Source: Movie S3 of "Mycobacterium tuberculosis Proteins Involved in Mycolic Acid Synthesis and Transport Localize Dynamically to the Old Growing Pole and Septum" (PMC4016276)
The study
The authors ask where enzymes that make mycolic acids, the long fatty acids of the mycobacterial outer envelope, are found in living cells. They express Mycobacterium tuberculosis proteins fused to GFP in the non-pathogenic, rod-shaped Mycobacterium smegmatis (mc2 155) and film them during growth and division.

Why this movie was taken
It follows one of these enzymes, the reductase InhA, as a GFP-InhA fusion made from a plasmid under an acetamide-inducible promoter. Bacteria grow under an agar pad at 37°C with a low dose of inducer (0.02% acetamide). Time zero is after about three hours of pre-incubation, so filming covers early expression. Wide-field fluorescence. Left panel: bright field (shown in red) merged with GFP (green). Right panel: GFP alone. Green reports the GFP-InhA fusion. One frame per hour, clock from 0 to 21 h. Scale bar 5 µm. A separate movie shows GFP alone as the control.

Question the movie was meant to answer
Where in the cell is GFP-InhA once it is expressed, and does its distribution change as the bacteria grow and divide?

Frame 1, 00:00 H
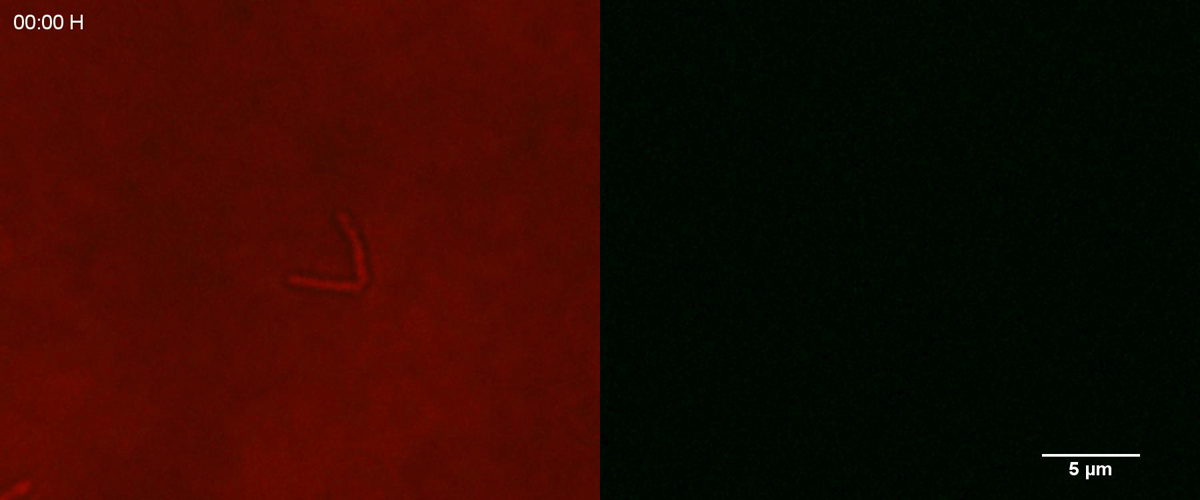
Mycobacterium smegmatis is a rod that grows by adding new envelope near its poles, and it divides by building a septum across the cell. Its outer membrane is rich in mycolic acids, so growing poles and septa need a steady supply of these very long fatty acids. InhA, the NADH-dependent enoyl-ACP reductase targeted by isoniazid, catalyses the last reduction in each round of chain elongation by the FAS-II system. Other work shows that it lacks membrane-spanning segments, so on its own it could spread through the cytoplasm; partner enzymes might instead hold it where envelope is being built. The GFP-InhA fusion tests these possibilities, with free GFP as the control for simple diffusion.

At the start, two rod-like arms, each about 4 µm long, meet at a sharp angle. They are probably sister cells still joined after division: in mycobacteria the daughters often snap into a V when the outer wall layer breaks on one side. A single frame cannot exclude one bent or branched cell. GFP-InhA is not detectable above background in either arm, even after the pre-incubation. Fusion made under the low inducer dose is therefore absent or too scarce to see, and its location cannot yet be judged.

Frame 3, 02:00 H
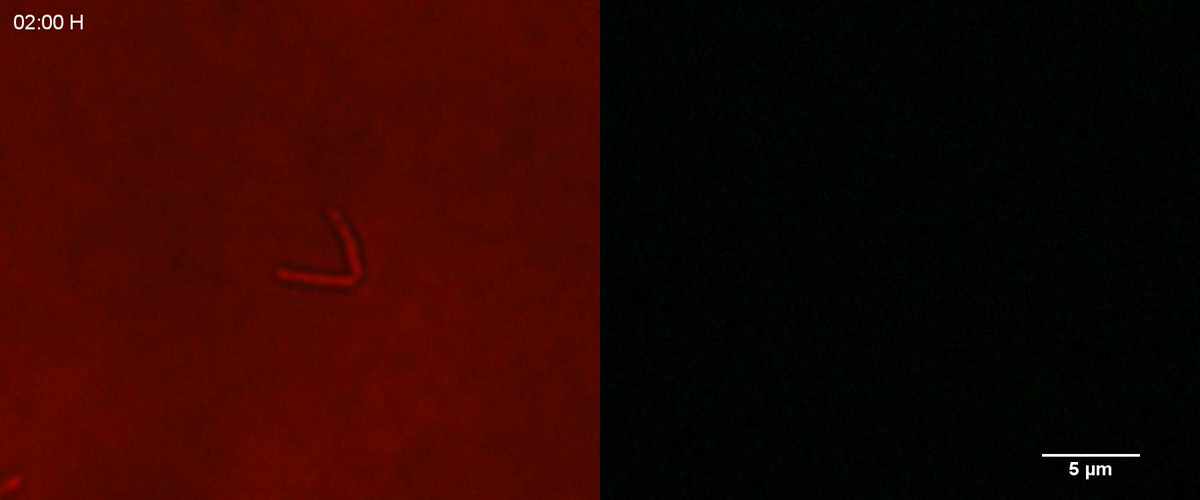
The bacteria barely grow in these two hours. The straighter arm lengthens by perhaps 0.3 µm, close to what a change of focus alone could produce, and the curved arm shows no clear gain. Well-fed *M. smegmatis* at 37°C typically doubles its mass in about three hours, so these cells are probably in a lag, with little insertion of new envelope at their poles. The pad itself need not impose it: in the free-GFP control movie the founding cells lengthen from about 6.4 to 8.9 µm in total over the same two hours. The state of this particular pair, or a cost of making the fusion, is a likelier guess. The arms keep their sharp angle and stay joined, and no new septum is evident, so sister cells versus one bent or branched cell remains unresolved.

GFP-InhA is still undetectable in either arm. The control cells already glow along their whole length at 00:00, so neither the promoter nor GFP maturation is always this slow. Weak synthesis or poor accumulation of the fusion in idle cells is more probable. The absence of signal says nothing yet about where InhA sits, or about the cells' own, unlabelled InhA.

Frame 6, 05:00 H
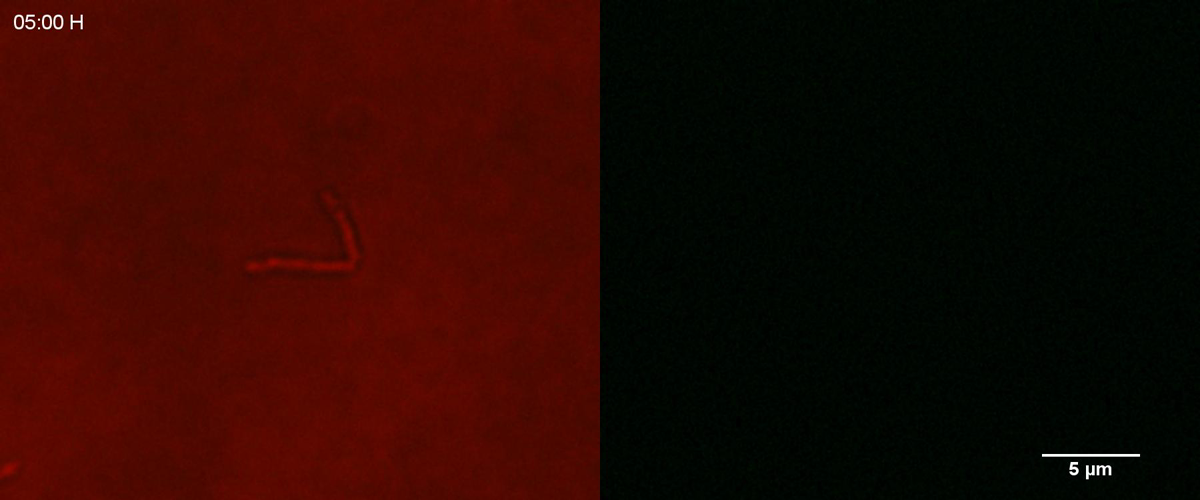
The bacterium has left its lag and is now building envelope, mainly in the straighter arm. That arm reaches only about 4.2 µm by 03:00, then grows to 5.4 µm by 05:00. The curved arm stays near 4 µm, with no gain beyond the measuring limit.

The extension appears at the free end: a slight kink lies just behind the tip, close to where the tip stood at 03:00, and the new length lies beyond it. This fits the polar growth known in mycobacteria, where wall and mycolic acids are added at the tip while the older sidewall stays put. If the arms are sisters, their free ends are old poles, which usually grow faster because a new pole first passes through a slow phase (PMC6978421). The kink probably marks where old wall meets new, though an early septum or a bend cannot be excluded.

GFP-InhA remains undetectable: neither arm stands out from its surroundings. Polar growth has therefore resumed without visible fusion, presumably supplied by the cell's own InhA.

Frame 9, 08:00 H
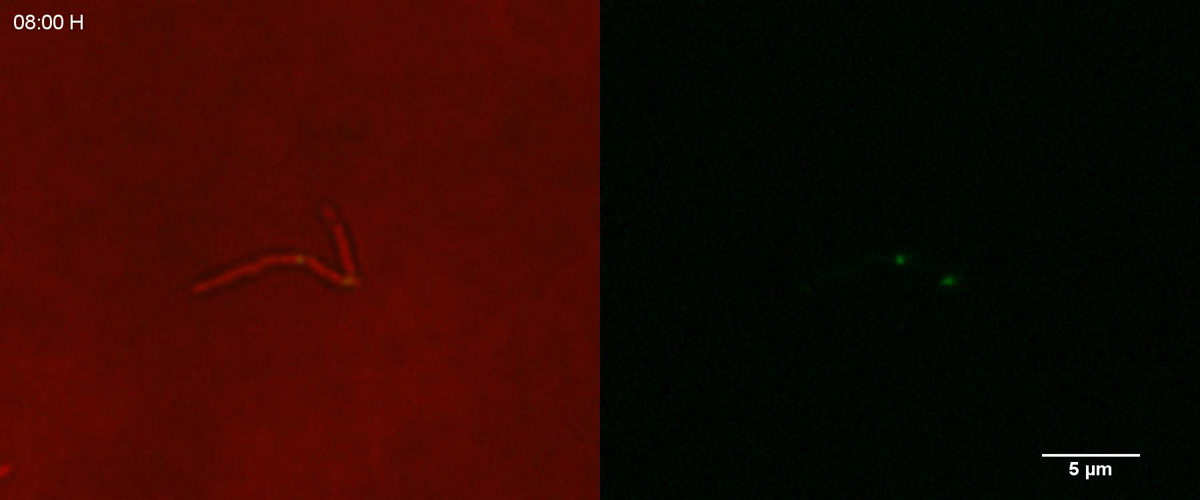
GFP-InhA becomes visible and gathers into foci instead of spreading evenly. It appears at 06:00 as a faint spot where the straighter arm meets the curved one, then brightens. A second focus, barely hinted at 07:00, is clear by 08:00 nearly 3 µm along the arm, where a new bend forms. A weak diffuse signal fills the rest of this arm from 06:00 and strengthens each hour; by 08:00 compact foci hold only about two fifths of the fluorescence. Free GFP fills control cells without such spots, so the InhA part of the fusion drives the clustering. The curved arm shows no signal and no growth, so the arms are probably separate sister cells.

The straighter cell lengthens from about 5.4 to 9 µm, mostly at its free end. Between 07:00 and 08:00 the side beyond the inner focus gains about 1 µm and the junction side about 0.6 µm, so the other end may be starting too. Yet no bright focus marks the free tip, only a speck near the detection limit. The junction focus may sit at this cell's new pole, and the inner one at a future, off-centre division site, recruited perhaps by partner FAS-II enzymes. No septum is visible, however, and small aggregates of the fusion remain possible.

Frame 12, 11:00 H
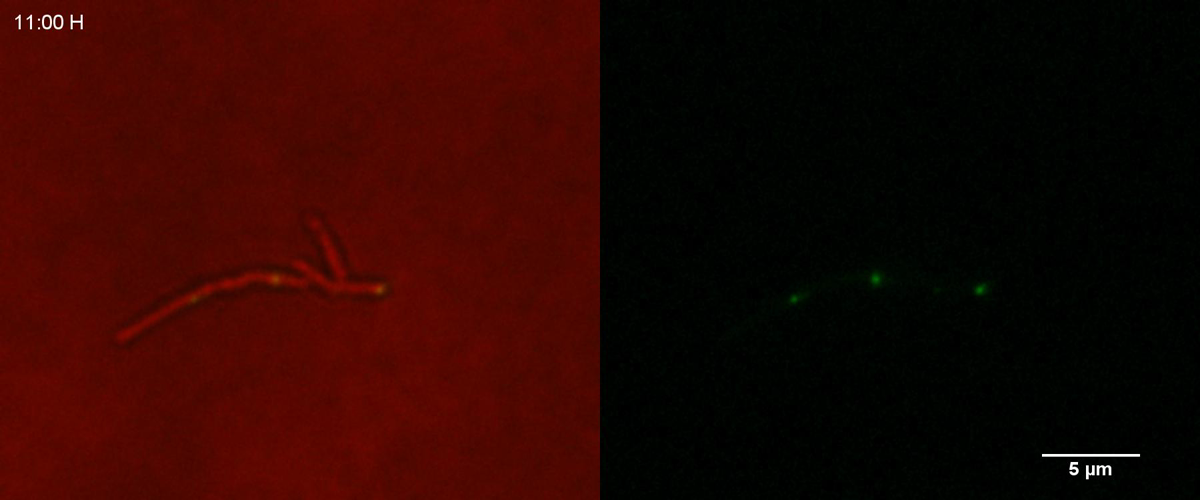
The growing cell divides, and GFP-InhA marks the neighbourhood of the division. A narrow gap appears beside the inner focus by 09:00. By 10:00 the two ends are offset about 1 µm from that focus, and by 11:00 they overlap side by side, a form of the abrupt separation typical of mycobacteria (PMC4999543). This supports the earlier guess of an off-centre division site, giving daughters of about 5 and 10.5–11 µm.

The inner focus stays in the longer daughter, nearly 2 µm behind its new pole by 11:00, so it does not follow that tip. In the shorter daughter, the junction focus moves on to the pole growing past the V-junction, leaving a weak spot behind at 09:00. The two draw apart from about 1.1 to 2.2 µm in two hours, a typical rate for a growing pole, while the bright focus stays within a few tenths of a micrometre of the tip. If the arms are sisters, this is now the daughter's old pole, so the pattern fits InhA gathering where mycolic acids are needed. The longer daughter's free end, also an old pole, extends without a focus. A new focus, faint at 10:00, sits near this cell's middle, possibly its next division site. Inert aggregates remain possible. The unlabelled arm still does not grow.

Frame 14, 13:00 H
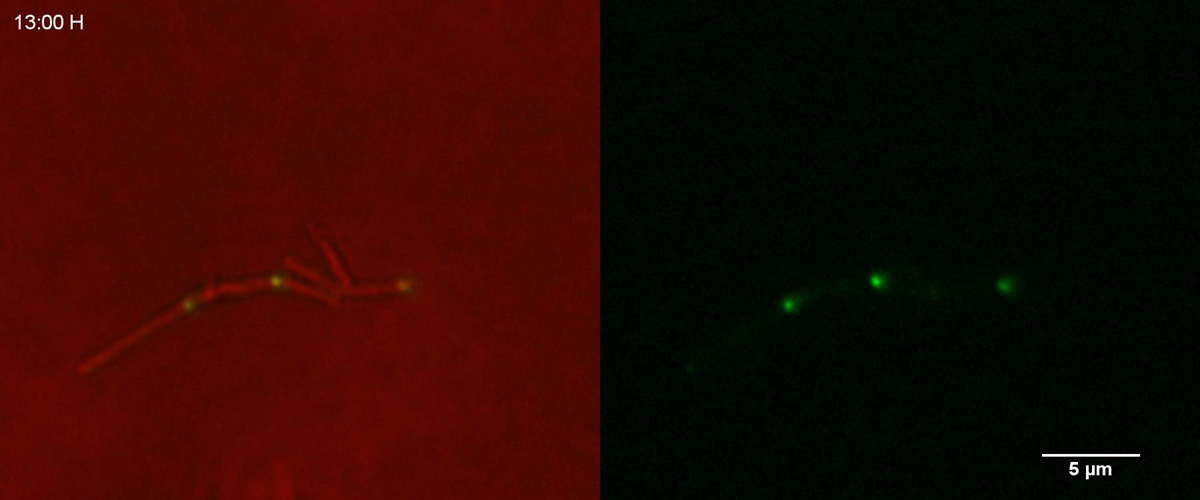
The longer daughter now grows from both ends, from about 10.5 to nearly 15 µm. The stretch from its free end to the mid-cell focus gains roughly 2 µm and the stretch beyond the inner focus 1–1.7 µm, while the two foci move only about 0.4 µm further apart. The new pole has therefore become active, and over this interval the foci behave as landmarks in wall that hardly grows.

These GFP-InhA foci brighten and the cytoplasmic signal, faint since 06:00, strengthens, consistent with continuing fusion synthesis. Most of the added fluorescence lies outside compact foci, which hold only about a quarter of the total at 13:00. The cell bends at both foci. By 13:00 a sharp kink and dim break interrupt it about 0.6 µm inside the mid-cell focus, probably an early sign of division there, though no free end shows. A weak spot also appears near this cell's free tip, so the earlier absence there may have reflected scarce fusion.

The shorter daughter lengthens to nearly 7 µm, its focus still riding the pole. That movement fits recruitment to growth, but a polar aggregate could be carried similarly. The unlabelled arm remains dormant.

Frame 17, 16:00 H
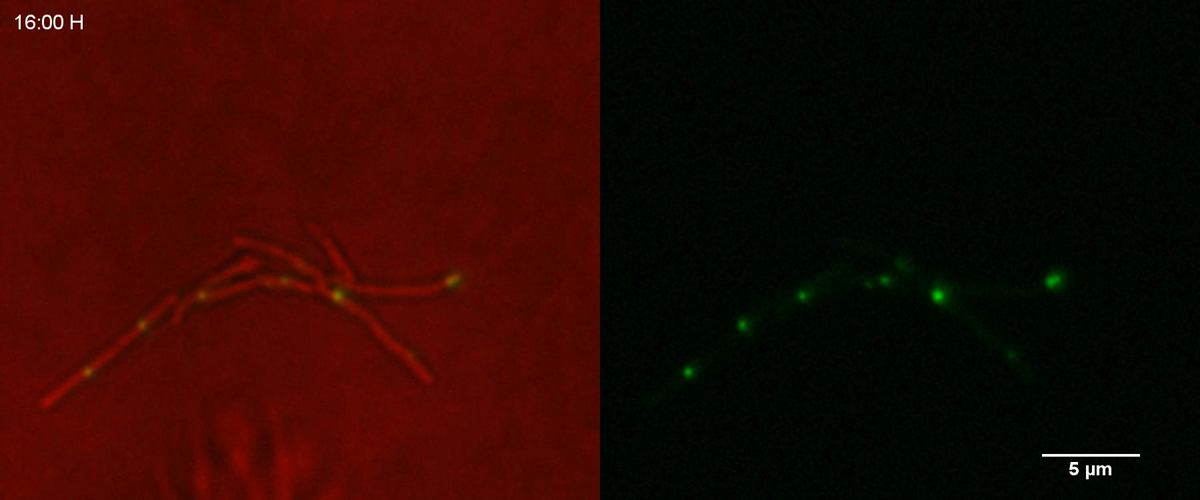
The lineage now divides faster, and GFP-InhA foci only loosely foreshadow where. By 14:00 the longer daughter has separated at or just inside its mid-cell focus, with a free end splaying beside its sister. Its outer product gains a faint inner focus at 14:00, which strengthens; yet the gap with offset ends that opens by 16:00 falls midway between this focus and the next, about 1.7 µm from each. So one separation lies at a focus and the next between foci, though which overlapping cell inherits some foci is unclear.

The spot near the outermost tip at 13:00 did not mark the growing pole: the tip advances while the spot falls from about 0.5 to 3 µm behind. The inner cell's new pole likewise advances from about 3.4 to 6.4 µm beyond its bright focus, with only a weak spot 1.6 µm behind the tip at 16:00. The shorter daughter's focus still rides its pole, now elongated or double, as that cell reaches about 12 µm. New mid-cell foci argue against one inherited aggregate, but aggregates collecting between nucleoids remain possible. The unlabelled arm stays dormant.

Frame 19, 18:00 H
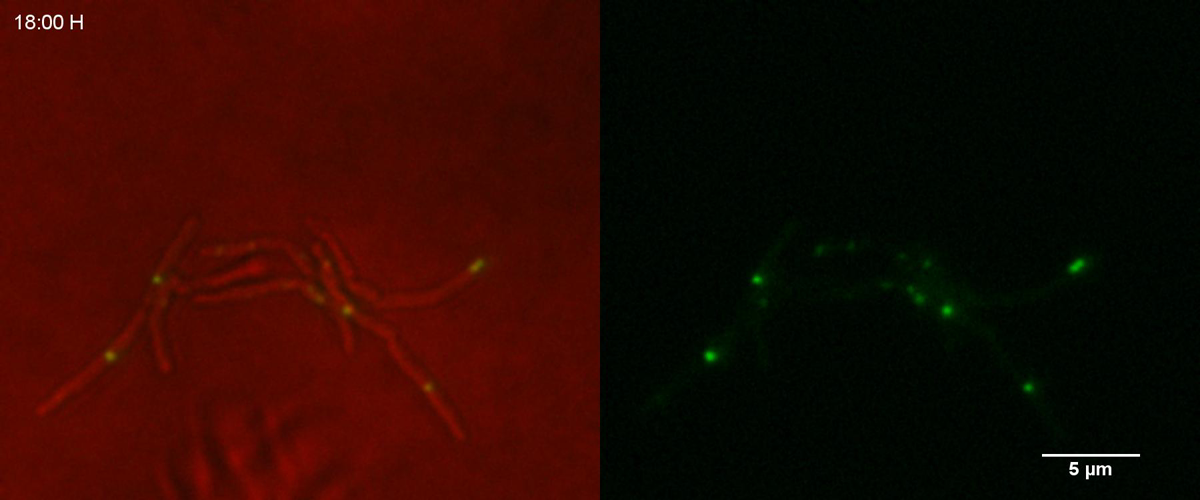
The dividing cells now extend their poles past their GFP-InhA foci. At one end of the colony, the outer cell separated by 16:00 lengthens from about 8.5 to 12.5 µm, adding roughly 1.5 µm beyond its outer focus and 1.4 µm beyond its inner one. At the opposite end, another separation appears near the brightest focus by 17:00: a free end emerges and slides past its neighbour. By 18:00 a second free end lies alongside the dormant arm, so the crowded centre is dividing too, although its parent cell cannot be resolved. The outermost tip at this end advances from about 1.6 to 3 µm ahead of a strengthening focus.

Bright foci thus mark the neighbourhood of some divisions better than sites of elongation. Focus spacing in both outer cells grows by nearly 1 µm, so these foci are not fixed wall landmarks: either the wall between them lengthens or the foci drift.

Small foci multiply in the crowded centre, probably reflecting continued synthesis and local assembly, or aggregation. The double polar focus stays at its tip, but without a wall landmark, pole growth and displacement by growth elsewhere are hard to tell apart here.

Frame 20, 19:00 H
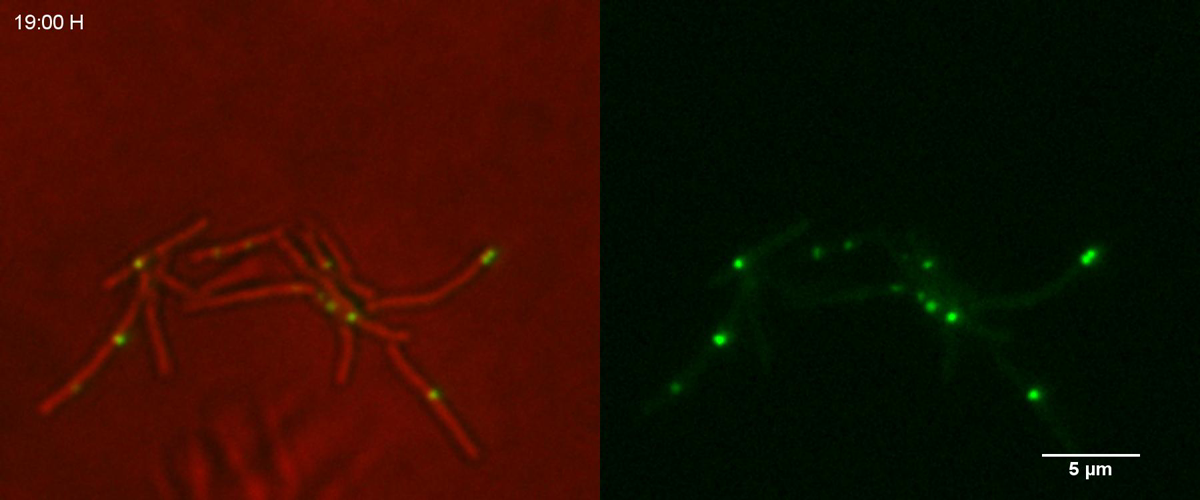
The outer cells at both ends of the colony now divide, and the break falls between GFP-InhA foci rather than at one. At one end, the upper daughter swings about 25° and frees a pole some 2 µm past its bright focus, while its sister's new end stays tucked beneath it. At the other, offset ends appear roughly midway between two bright foci, about 3 µm from each. Such sudden pivoting and offset suggest mechanical snapping of the outer wall after septation, which probably finished earlier.

Neither break had a bright focus at 18:00, as with the mid-interval separation at 16:00, so bright foci are not needed where the cell separates, although transient recruitment between hourly frames could be missed.

Both outermost tips extend about 0.7 µm beyond their foci, again without bright tip label. In one of these cells the speck behind the tip, barely visible at 18:00, becomes a clear focus about 2 µm back. Every focus and the diffuse pool brighten together, by about 1.6-fold or more, while the empty background doubles, so this hour's jump may be partly a change of exposure and cannot be read as a burst of synthesis. The double polar focus still stays at its tip.

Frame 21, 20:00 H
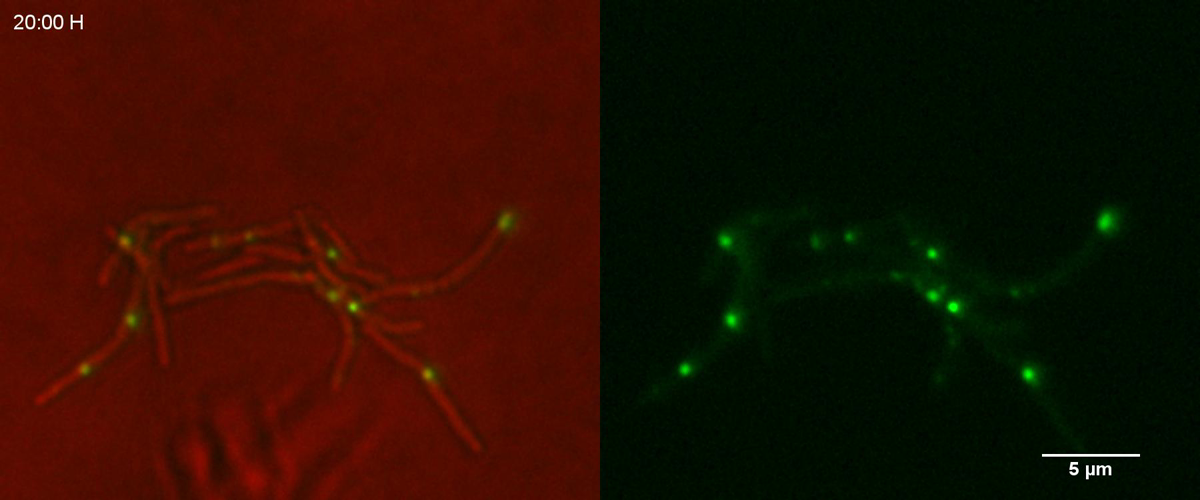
The colony keeps elongating, and one recent daughter bends sharply at its bright GFP-InhA focus. The cell that pivoted free by 19:00 was nearly straight; by 20:00 its two parts are about 50° out of line there. This could be the start of a V-snap, but no gap is resolved, and the sister's new end, tucked beneath at 19:00, now pushes across exactly this point. Crowding could therefore simply have bent the cell, and overlap makes it uncertain which of the two holds the focus.

Both outermost cells extend their tips another 0.8–0.9 µm beyond their foci without a bright tip signal. In one, focus spacing stays near 3.4 µm while the weaker focus more than doubles in brightness and its neighbour does not, which suggests the fusion accumulates at existing sites rather than marking elongating wall.

The polar focus, now one broader patch that may be partly defocused, remains at its tip. That cell also gains a weak focus about 6 µm back, and faint spots appear in a central cell, probably through continued recruitment or aggregation.

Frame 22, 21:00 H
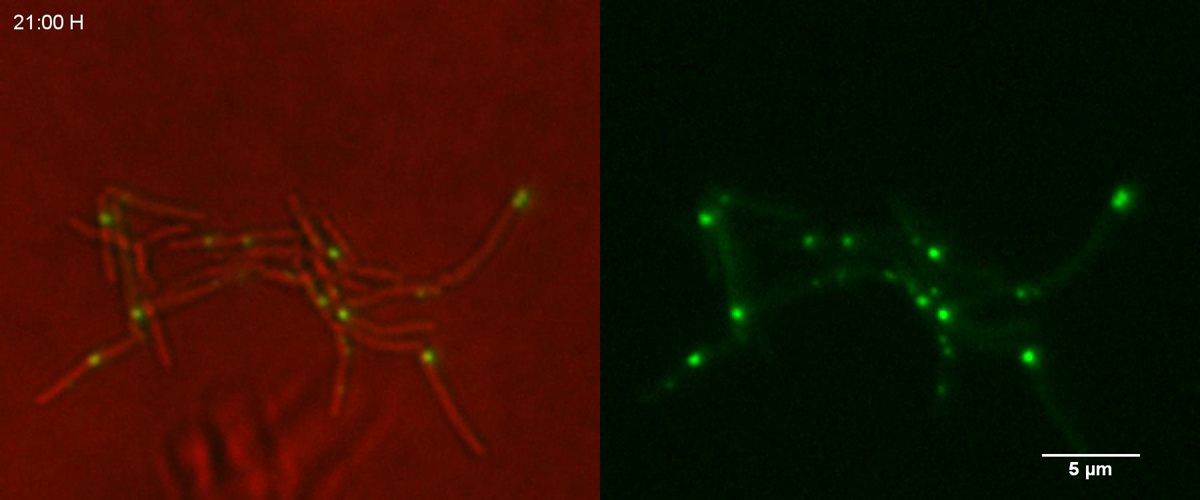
The colony keeps growing and separating, and its sharp bends and breaks lie near GFP-InhA foci without matching them exactly. One outermost cell, gently curved at 20:00, folds abruptly about 0.5 µm from its bright focus, like a V-snap after septation, though no gap is resolved. At the opposite end, the outer cell's inner end is now offset from its sister, roughly 1 µm past the sister's bright focus. The foci on either side move slightly closer (about 3.4 to 3.1 µm) despite growth, which suggests that they lie in separate cells. The daughter bent at 20:00 now folds to about a right angle, its crease about 1 µm beyond the bright focus. The link to division sites is therefore close but loose.

The two outermost tips extend roughly 1 and 0.6 µm beyond their foci, still without bright tip label. The polar patch again resolves into two lobes and stays at its tip, while the weak focus behind it brightens, gains a fainter partner at a bend, and falls back from about 6 to 7 µm. That spacing fits wall added at or just behind this labelled pole.

Overall, the bright foci lie mostly near old or current division sites and at one pole, yet they hold only about a fifth to a quarter of the fluorescence; the rest is spread through the cells or too blurred to resolve. Recruitment to FAS-II partners is plausible; aggregation of overexpressed protein remains possible.

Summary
*M. smegmatis* extends its envelope near the poles and divides by septation, often followed by abrupt separation. Both processes need mycolic acids, whose long chains are made by FAS-II, including InhA. The founding pair, probably sisters, barely grew until about 03:00. One arm then lengthened, mainly at its free end, from about 4 to 9 µm by 08:00; the other stayed dormant for as long as it could be followed, at least to 18:00.

GFP-InhA appeared at 06:00 as a spot at the junction over a very weak diffuse signal, and a second focus was clear by 08:00. The growing cell separated near this inner focus at 09:00–11:00. By 13:00 the longer daughter was growing at both ends, and from 14:00 to 21:00 repeated separations and sharp bends built a branching colony. Foci multiplied while the diffuse pool strengthened. Most advancing tips outgrew their foci, but one focus stayed at its pole from 09:00 to the end. Some separations occurred near foci, whereas those at 16:00 and 19:00 fell between them.

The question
The movie answers partly. Once visible, GFP-InhA forms discrete foci near some past, current or possible future division sites and at one pole, but compact foci hold only about two fifths of the fluorescence at 08:00 and a fifth to a quarter by 21:00, so much of it is diffuse (blur makes these shares approximate). Its distribution does change: one or two foci become many, new ones arise inside cells, and growing tips leave others behind (13:00 to 21:00). In the control movie free GFP fills the cells without bright foci, so clustering depends on InhA. The link with division is real but loose, and the link with elongating tips is weak. A companion movie with Wag31 agrees: its brightest GFP-InhA foci sit at new poles in the crook of a V, with little Wag31, while the strongest Wag31 poles lack comparable ones. Hourly frames, no septum marker, crowding and an abrupt brightening of the whole field at 19:00 limit the reading. Nothing here distinguishes recruitment by FAS-II partners from aggregation, or shows where native InhA sits; a misfolded reporter also forms polar foci in this species (PMC6787098).

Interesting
1. One founding arm stays small and unlabelled while the other founds the colony. It could be dormant, damaged or dead, or have lost the plasmid; the lack of growth is fairly certain, the cause is not. Viability and membrane-potential dyes, with a constitutive plasmid reporter, could test this.

2. Most tips elongate past bright foci, so large GFP-InhA clusters seem unnecessary at growing ends. Native or diffuse InhA may suffice, or foci may hold inactive protein. The exception is probably the old pole of the shorter first daughter, which kept its focus for twelve hours; the free end of the longer daughter, also an old pole, did not. I am confident of the separation, not of its meaning. Tagging InhA at its own locus, with fluorescent D-amino acid and trehalose labelling of new envelope and photobleaching of foci, could test it.

3. The growing arm first extends mainly at its free, probably old, pole; a daughter's new pole, freed by about 10:00, is active by 11:00–13:00. This fits the lag of about three hours between pole birth and fast growth measured in *M. smegmatis* (PMC6978421), since the septum forms before the cells separate; one lineage gives moderate confidence. Pulse-chase wall labelling with a Wag31 marker in many cells, imaged every few minutes, could measure the delay.

